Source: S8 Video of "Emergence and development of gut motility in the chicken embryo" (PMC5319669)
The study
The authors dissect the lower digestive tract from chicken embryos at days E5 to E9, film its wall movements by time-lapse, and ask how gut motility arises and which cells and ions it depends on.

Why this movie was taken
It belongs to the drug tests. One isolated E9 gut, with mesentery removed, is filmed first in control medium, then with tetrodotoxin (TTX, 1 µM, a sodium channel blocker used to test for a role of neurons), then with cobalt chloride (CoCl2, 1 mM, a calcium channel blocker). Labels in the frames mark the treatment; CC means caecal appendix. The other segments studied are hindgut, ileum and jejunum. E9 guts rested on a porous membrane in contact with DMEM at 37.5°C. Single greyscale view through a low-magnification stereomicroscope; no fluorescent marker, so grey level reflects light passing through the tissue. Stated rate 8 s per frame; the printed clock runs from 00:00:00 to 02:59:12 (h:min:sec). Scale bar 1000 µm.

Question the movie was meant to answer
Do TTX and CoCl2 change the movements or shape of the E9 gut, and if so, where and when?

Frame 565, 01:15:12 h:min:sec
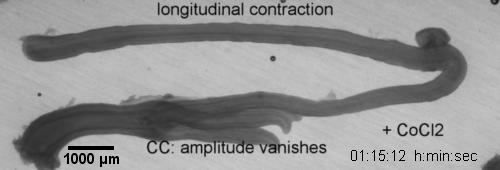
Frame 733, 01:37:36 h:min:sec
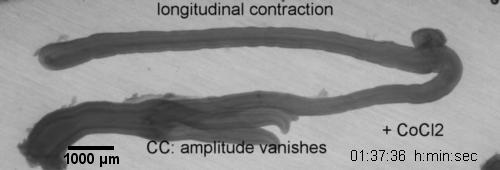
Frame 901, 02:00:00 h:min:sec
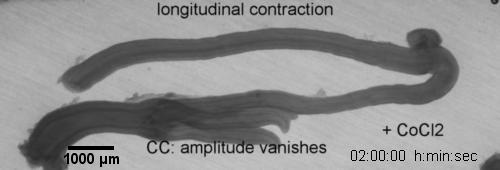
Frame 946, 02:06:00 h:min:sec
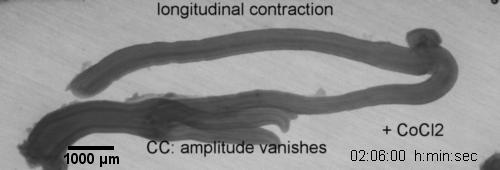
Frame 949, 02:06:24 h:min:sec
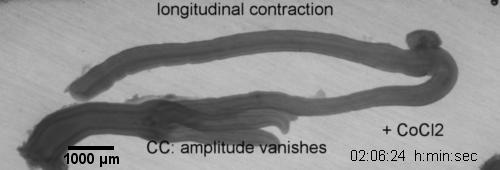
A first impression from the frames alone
Under cobalt, waves in both limbs run mainly toward the bend, so the ileum reverses its early control direction. Seen (notes): early control ileal rings ran mostly from bend to caeca, then started within the segment and spread both ways. In cobalt most ileal rings run from the caecal side to the bend from about 1:15, and jejunal rings run toward the bend from about 1:48. The yolk-stalk region thus becomes a place where waves converge. Inference: cobalt may silence initiation sites unevenly, leaving those near the caeca and near the jejunal cut end in control. Caution: distinct views are 24 s apart. At 1.3-1.6 rings per mm, a step of about 190 µm toward the bend looks the same as about 500 µm toward the caeca, which is about 21 µm/s, the control speed and early control direction. That alias would need a ring about every 33 s. The isolated late rings at about 8 µm/s argue against it but do not exclude it for the dense trains.

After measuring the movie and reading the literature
Gut waves switched direction; cobalt's role is unproven
In one isolated chick gut, contraction rings in the ileum that first ran from the umbilical bend to the caeca ran mostly the other way for about an hour under cobalt, but one of three drug-free guts from the same paper made the same switch, so cobalt is not needed to explain it.

Two limits come first. Only one movie contains cobalt, so its effect on direction rests on one gut, and no untreated E9 gut was filmed for three hours. Cause therefore cannot be tested here.

Contraction rings in the embryonic chick gut start at many places, spread both ways and cancel when they meet. Net direction tells which source fires first. The first reader saw ileal rings run from the bend (umbilicus) to the caeca in early control and the other way in cobalt, and proposed uneven silencing of sources.

The ileal change is real in this gut. Between 75 and 134 min, 17 rings at mid-ileum ran to the bend, 2 to the caeca and 7 were unclear. The power share toward the bend was 0.67-0.85 against a shuffled null of about 0.50 +/- 0.08, compared with 0.33 in control. Rings are slow and sparse enough for the 24 s sampling, at the published speed of about 7 µm/s, so an alias is effectively excluded. The early control direction is confirmed at 4 s per frame in S6, the same gut.

Several measurements limit this. Near the caeca the count was 16 to 10, and single windows of the caecal half ran the other way or were neutral (0.29, 0.49). After 134 min the bias was gone (5 to 5), and near the bend it was reversed (1 to 9), with cobalt still present. A jejunal bias to the bend appears only near the bend, at 105-134 min (0.64-0.67); elsewhere it is absent or opposite. Collisions move to mid-ileum late, so the yolk-stalk region is not a fixed meeting place.

The cobalt explanation is not supported. The early bias faded within control (0.16 to 0.50). One drug-free gut of three, S5 at E8, made the same switch in about 20 min: 8 of 9 clear rings away from the umbilicus at first, 7 of 10 toward it at the end, power share 0.17 to 0.73. S6 lost its bias without reversing, and S4 showed no switch (by eye).

The source paper gives convergence on the umbilicus as the usual E6-E8 pattern, and Fig 6a shows it at E7 in TTX before cobalt. Fig 6c plots an E9 ileum in cobalt, but I could establish neither its orientation nor that it is this gut; it could even run the other way. Later work reports that wave origins wander naturally.

Best reading: slow competition between sources, with cobalt possibly helping. Decisive test: paired untreated and cobalt-treated E9 guts filmed for three hours.

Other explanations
1) Cobalt silences sources unevenly (first reader), about 25%. For: bias peaks 20-80 min after cobalt; the paper finds segment-specific effects. Against: bias already lost in control, drug-free switch in S5, bias gone again with cobalt present; one gut.
2) The early cobalt excitation of the hindgut drives waves into the ileum, about 7%. For: direction. Against: the hindgut fades about 20 min after cobalt, the ileal bias lasts much longer; continuity through the caecal junction not measured.
3) Sampling alias, about 2% for the ileum (see details); not excluded for the jejunum.
4) Tissue shortening mistaken for wave motion, about 1%: the shift is far slower than the rings.

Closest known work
Nearest, opened: PMC9465477 (Chevalier 2022): wave origins in chick embryo gut drift continuously before and after TTX and can vanish, explained as natural evolution of stochastic myogenic tissue. Same kind of change; no cobalt, no ileal reversal. PMC5319669 (source, opened): same convergence as normal E6-E8 pattern and in E7; does not describe a direction change within an E9 gut. PMC8874353 Shikaya 2022 (passages opened): map of wave origins E8-E12, scattered early, confined by E12, shifted after TTX. PMC11903454 (passages opened): in chick caecum faster sites dominate slower ones. PMC11458798 (abstract only): mouse gut calcium waves stopped by CaV1.2 and gap-junction blockers. PMC6826228 not available. Left as new: only that one E9 ileum passed through an hour of mostly bend-directed waves under cobalt and then left that state.

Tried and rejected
Subsampling S6 from 4 s to 24 s: ileal sign survives weakly (0.16 becomes 0.37), jejunal bias does not, so early jejunal directions were rejected. Grey-level and fixed-box kymographs were dominated by lumen brightness and tissue shift. Matching Fig 6c to this gut failed, and my first reading of its orientation is withdrawn after Fig 6a. TTX bend kymograph is mixed and supports no claim. S4 was judged by eye only; its ileal waves are faint.

